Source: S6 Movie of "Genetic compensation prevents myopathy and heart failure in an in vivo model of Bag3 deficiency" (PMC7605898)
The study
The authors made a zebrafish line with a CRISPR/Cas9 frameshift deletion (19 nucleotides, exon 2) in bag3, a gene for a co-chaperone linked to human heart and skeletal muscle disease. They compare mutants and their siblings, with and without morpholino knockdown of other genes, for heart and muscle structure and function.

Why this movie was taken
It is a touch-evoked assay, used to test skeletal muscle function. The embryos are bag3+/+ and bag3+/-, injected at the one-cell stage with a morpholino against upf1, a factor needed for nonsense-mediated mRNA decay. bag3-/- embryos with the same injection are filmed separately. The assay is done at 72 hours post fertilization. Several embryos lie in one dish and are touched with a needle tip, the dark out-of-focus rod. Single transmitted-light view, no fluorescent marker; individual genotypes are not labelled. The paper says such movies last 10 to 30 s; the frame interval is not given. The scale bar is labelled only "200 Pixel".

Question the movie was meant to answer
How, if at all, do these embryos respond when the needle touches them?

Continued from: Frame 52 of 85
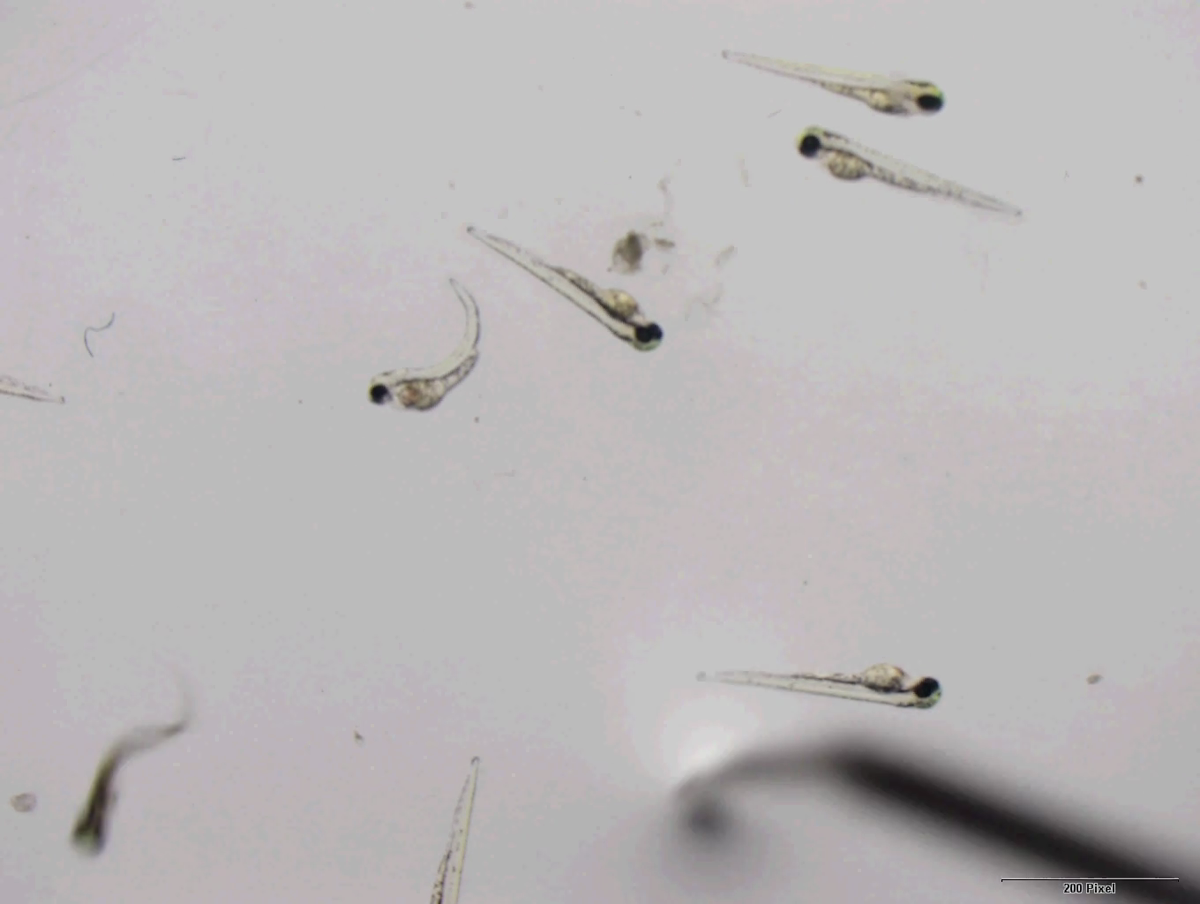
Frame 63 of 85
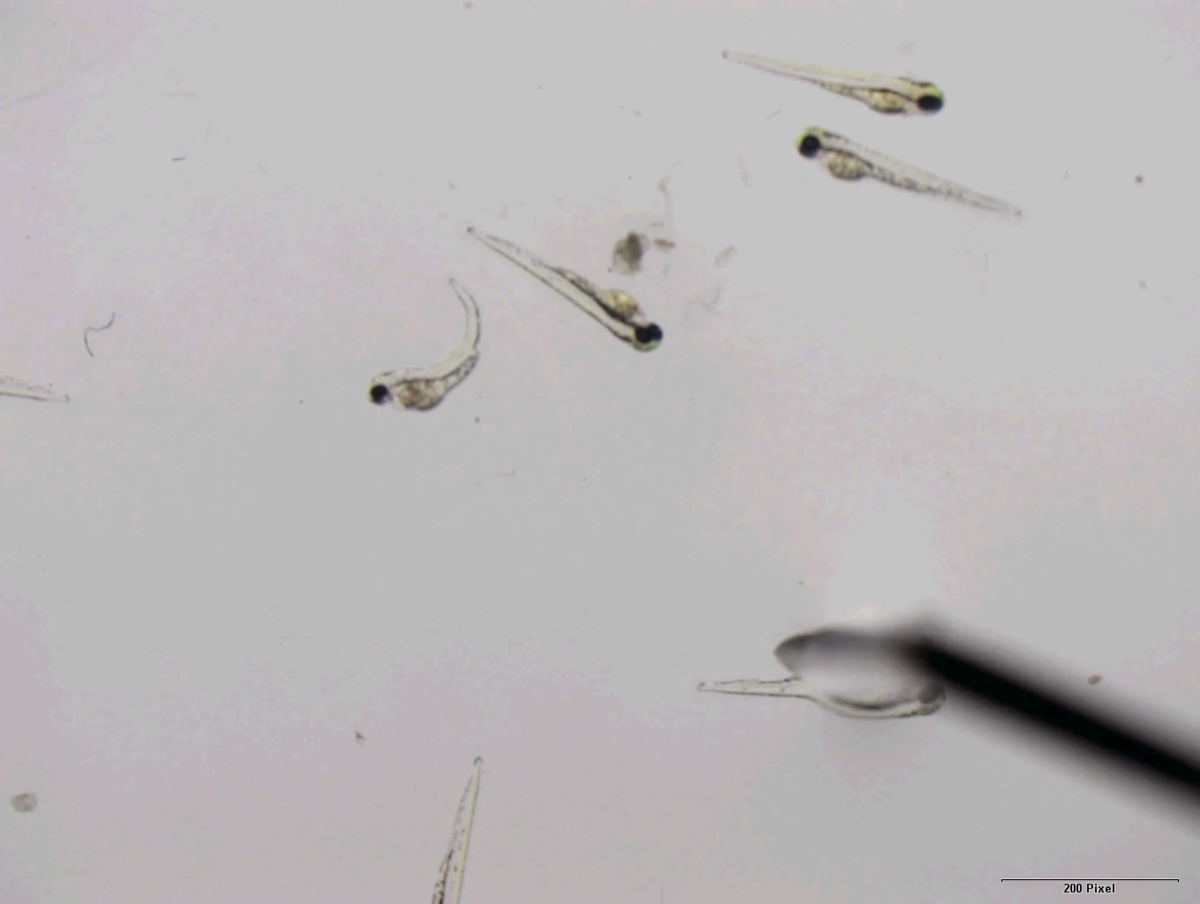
The isolated straight embryo does not escape while the needle sits over its yolk and trunk, so its touch response is still unproven. Its head and tail tip stay near their places throughout, whereas an escape wave through the myotomes would carry both away. Its mid-trunk looks bowed away from the tip, but the apparent bend moves headward as the needle does, and the hind trunk looks straight again. The water surface dimpled by the needle probably refracts the image, as it did with the second embryo, though a light push could add to it. Contact is therefore uncertain, and the stillness cannot be read as sensory or muscle failure.

The eighth embryo has left the view within two frame intervals, consistent with its trunk muscle continuing to drive the headfirst swim. The second embryo's tail creeps slightly farther into view, probably by drift. The curved embryo and the others remain at rest.

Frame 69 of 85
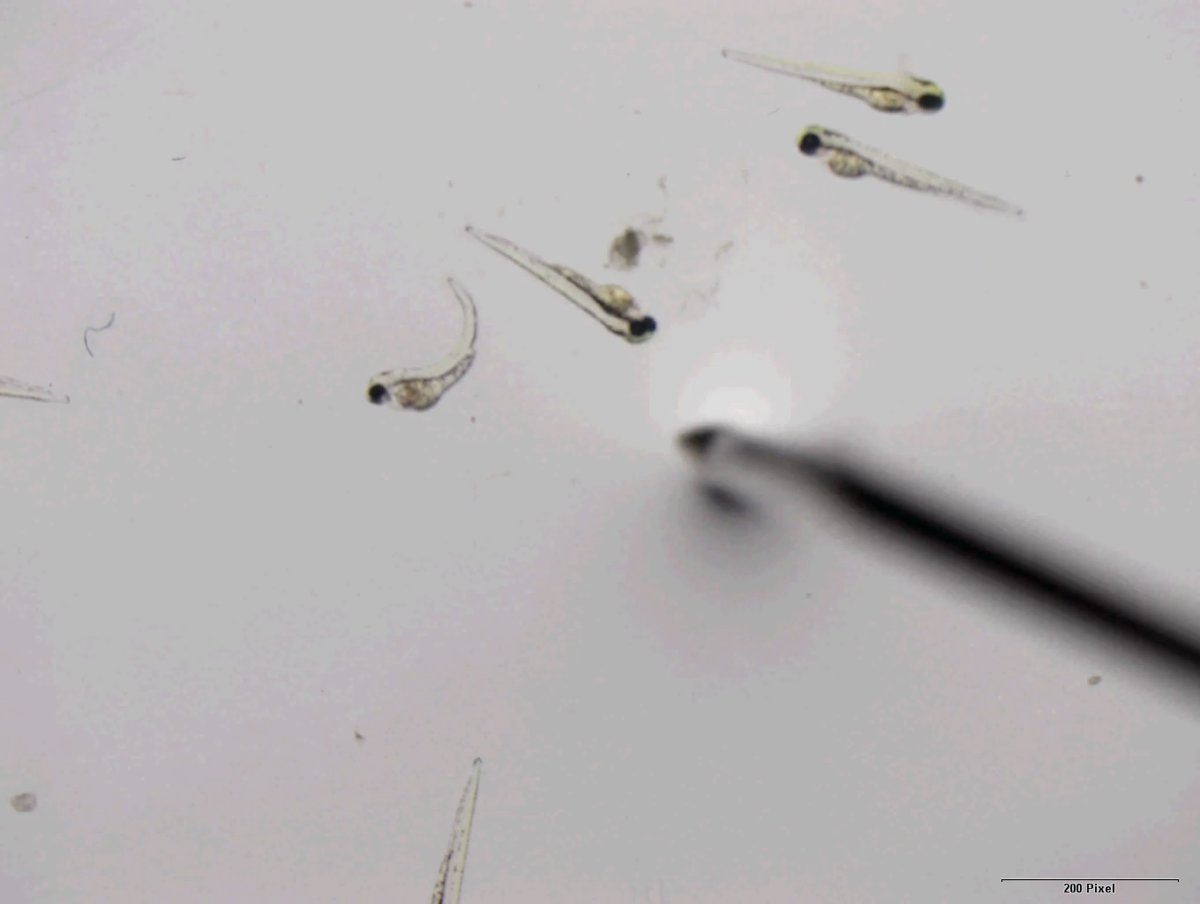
The isolated straight embryo now escapes, so its touch-to-muscle pathway works and the stillness noted earlier reflected contact that was absent or too weak. The animal stays in place for one more frame. The needle then sweeps sideways across its trunk, and by the next frame the embryo has gone roughly two-thirds of a body length headfirst, with its tail curved and its head blurred. It moves away from the needle, which rules out a push. One interval later it has left the view, at least another body length on, so spinal motor drive probably continued to power alternating myotome contractions, though individual beats are not resolved.

It is the fourth animal seen to swim and the third to do so after needle contact or close approach, again arguing against general paralysis from the upf1 knockdown.

The needle then nears the head of the straight embryo beside the curved one. That head seems to shift slightly away, but debris and the resting embryos around it shift too, so the bent water surface or displaced water is likely and its touch response remains untested.

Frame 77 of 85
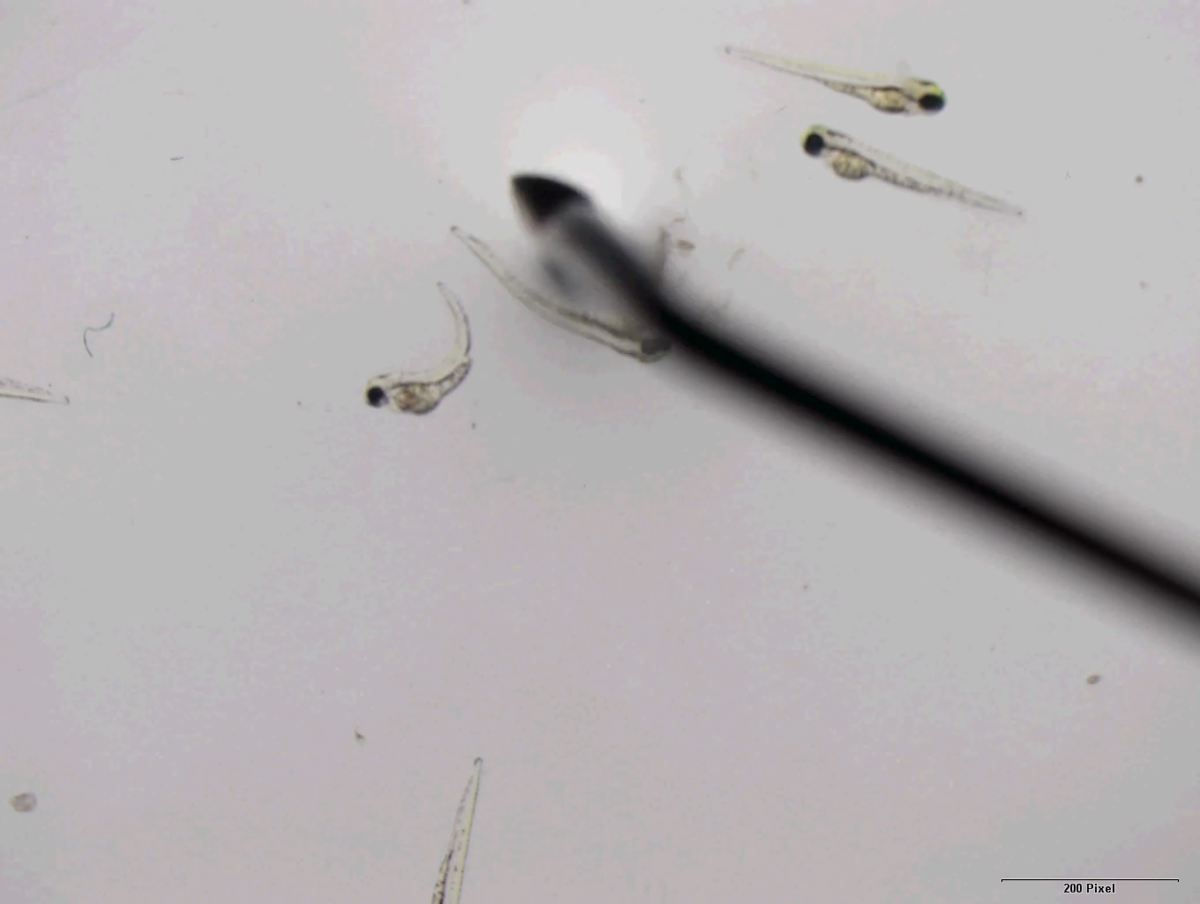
The straight embryo beside the curved one has not escaped, although the needle tip reaches its head and sweeps tailward over its yolk and trunk. Trigeminal neurons should detect effective head contact, and earlier escapes carried animals well away within two frame intervals. Here the tail tip stays near its resting place, and what is visible of the front end ends close to where the head was.

Midway through the sweep, arcs appear on both sides of the tip while the tail still points the same way. One trunk cannot lie on both sides, so the dimpled water surface splits its image, as with the animals approached earlier. The later bow away from the needle is therefore poor evidence of myotome contraction, though a weak bend could be hidden. The slight tailward shift is probably optical as well, since the curved neighbour's image shifts the same way.

Because the tip may not have pressed on the skin, sensory or muscle failure cannot be inferred. The other embryos rest.

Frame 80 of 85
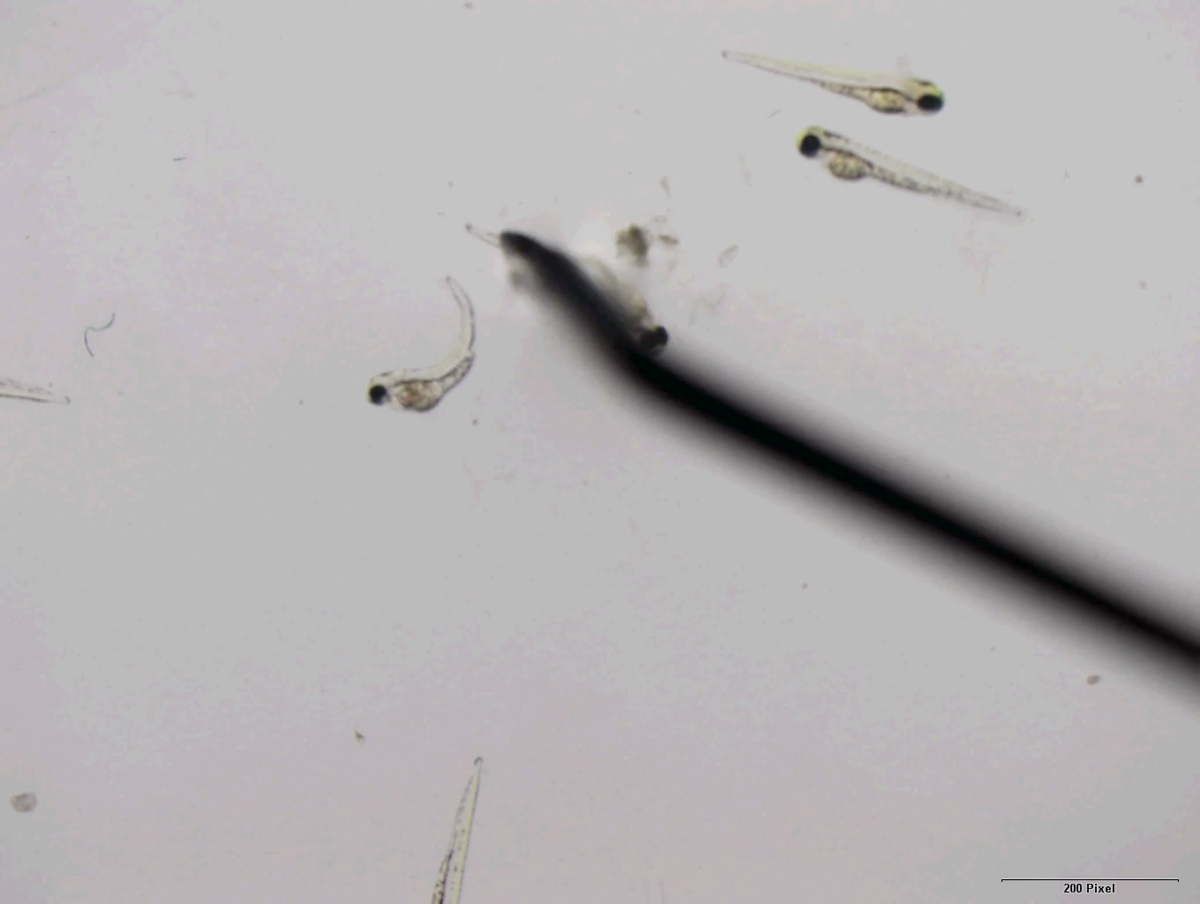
The straight embryo beside the curved one still has not escaped: its tail tip and eye end up about one straight body length apart, with the head near its earlier place. The apparent bow beside the needle persists for one frame, then fades and is gone as the tip moves back over the hind trunk. Active recovery through opposing myotome contraction is possible. However, the earlier arc was already about as long as a whole neighbour with the head hidden, so refraction at the dimpled water surface probably stretched and displaced its image.

The tail tip moves slightly headward, and the images of the curved embryo and the resting pair return toward their earlier places, so a relaxing water surface is enough to explain it. The needle tip now looks sharper, as it did when the second embryo escaped, and has probably entered the water close to the embryo's depth. Touch is therefore more likely, though only this last frame could show a response to it. Failed sensing, a high escape threshold and weak muscle all remain possible. The other embryos launch no swim, and the curved one keeps its flexure.

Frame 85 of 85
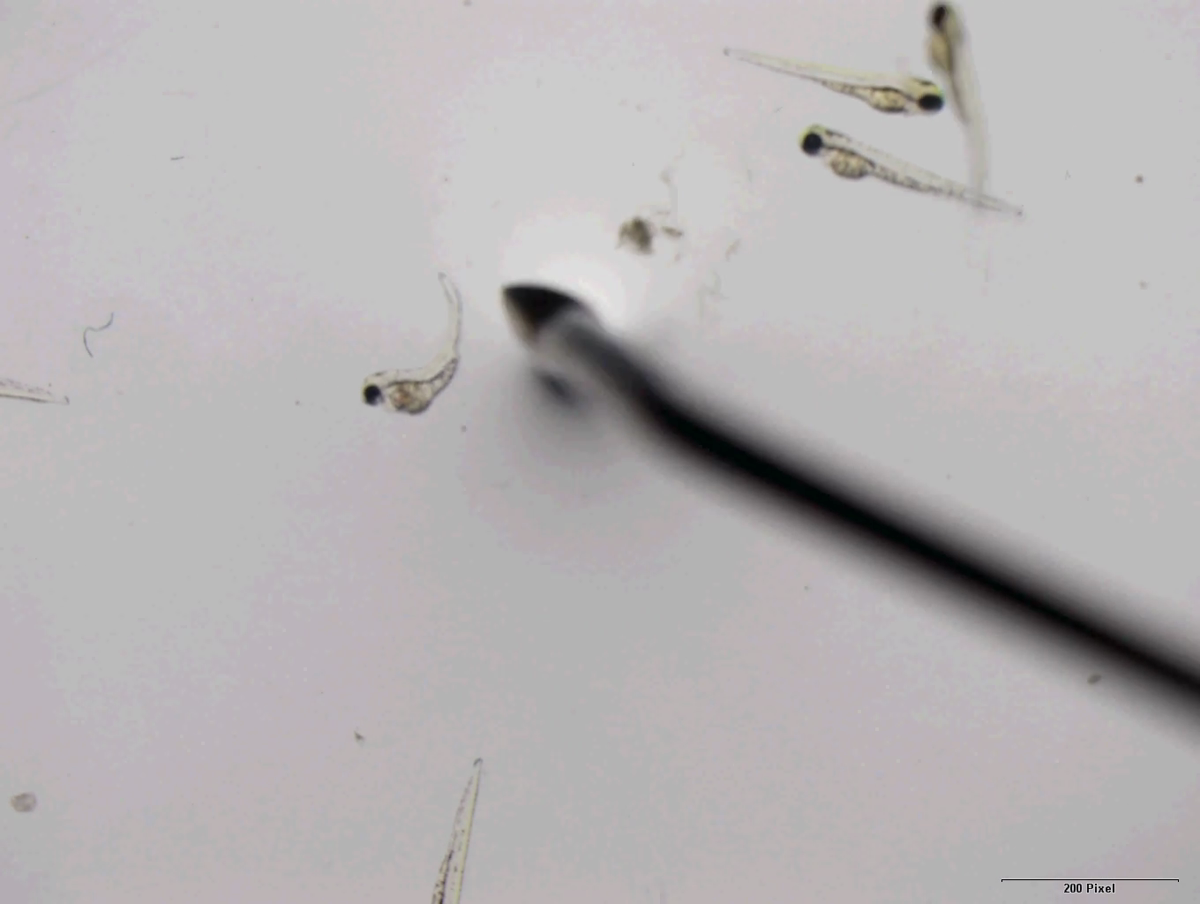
The straight embryo beside the curved one escapes as soon as the needle tip bears on its hind trunk, so the failed sensing or weak muscle left open earlier no longer fits; previous contacts were probably absent or too weak. Within one interval it turns by roughly a right angle and its head moves about a body length, which fits a strong one-sided myotome contraction followed by a swimming stroke. It then covers less ground each interval while its curved tail gradually straightens, as expected when spinal drive wanes and the body glides. It passes over two resting embryos without setting them off.

The curved embryo's image shifts slightly as the needle nears, as refraction would make it, and the animal keeps its dorsal flexure and does not swim; it and the resting pair remain untested.

All four animals clearly probed eventually swam, and a fifth swam without a visible trigger. Upf1 knockdown therefore leaves the touch-to-muscle pathway working in these siblings, though subtle weakness, and any effect of losing bag3, cannot be judged here.

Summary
In 72-hour zebrafish generally, skin sensory neurons detect touch and excite hindbrain and spinal circuits, which drive trunk myotomes first to turn the body and then to swim. These upf1-knockdown siblings behave as if that chain works. Times are frame numbers, since the interval is unknown.

The embryo under the needle swims off between frames 3 and 5, covering about 1.3 body lengths. The second stays put through several approaches (frames 7–30), its apparent bends being mostly refraction at the water surface; it escapes with a sharp turn between frames 30 and 31 and stalls at the edge of view by about frame 34. An eighth embryo enters by frame 49 and turns and swims strongly through frame 52, without a visible trigger. The isolated straight embryo stays still with the needle over it at frame 63 but escapes between frames 64 and 65. The embryo beside the curved one escapes between frames 80 and 81, then slows as its tail straightens, probably as spinal drive wanes. The dorsally curved embryo and the resting pair never clearly receive a touch or swim.

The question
These embryos respond to effective touch by escaping: all four clearly probed animals turned or swam headfirst, typically about a body length within one or two frame intervals (frames 3–5, 30–31, 64–65 and 80–81). Earlier needle approaches evoked no escape. They mostly distorted the image: a fibre fixed to the dish shifts with the second embryo and returns with it, so skin contact was probably weak or absent.

The movie answers clearly that the knockdown does not abolish touch-evoked swimming in these siblings. It answers only partly how normal that swimming is: tail beats are unresolved, touch force is uncontrolled, three embryos were not clearly tested and genotypes are unknown. It contains no bag3-/- animals, so it cannot show what losing bag3 does.

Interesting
1. The second embryo and the one beside the curved animal ignored several approaches, then escaped fully just as the needle tip looked sharp and the image distortion fell (frames 31, 80–81). The simplest reading is that the needle had only dimpled the water surface until then, so the delay need not mean a raised escape threshold. Confidence is moderate, because contact itself is not seen. Calibrated touches filmed from the side at high speed, with control-morpholino siblings, would test it.

2. One embryo kept a dorsal tail curve throughout; its apparent shifts near the needle reversed almost completely and were mainly optical. A fixed axis defect is likely (fairly sure); its cause, such as upf1 loss, morpholino toxicity or chance, is unknown. Scoring curvature across doses, with upf1 mRNA rescue and notochord and muscle imaging, would help.

3. Resting embryos did not launch when neighbours swam nearby or overhead (frames 32, 85), yet the eighth swam without a visible trigger. Flow may be below the lateral-line escape threshold at this age, and the eighth's bout may be spontaneous or follow an unseen touch. I am unsure; calibrated water jets and wide-field recording without a needle would separate these.

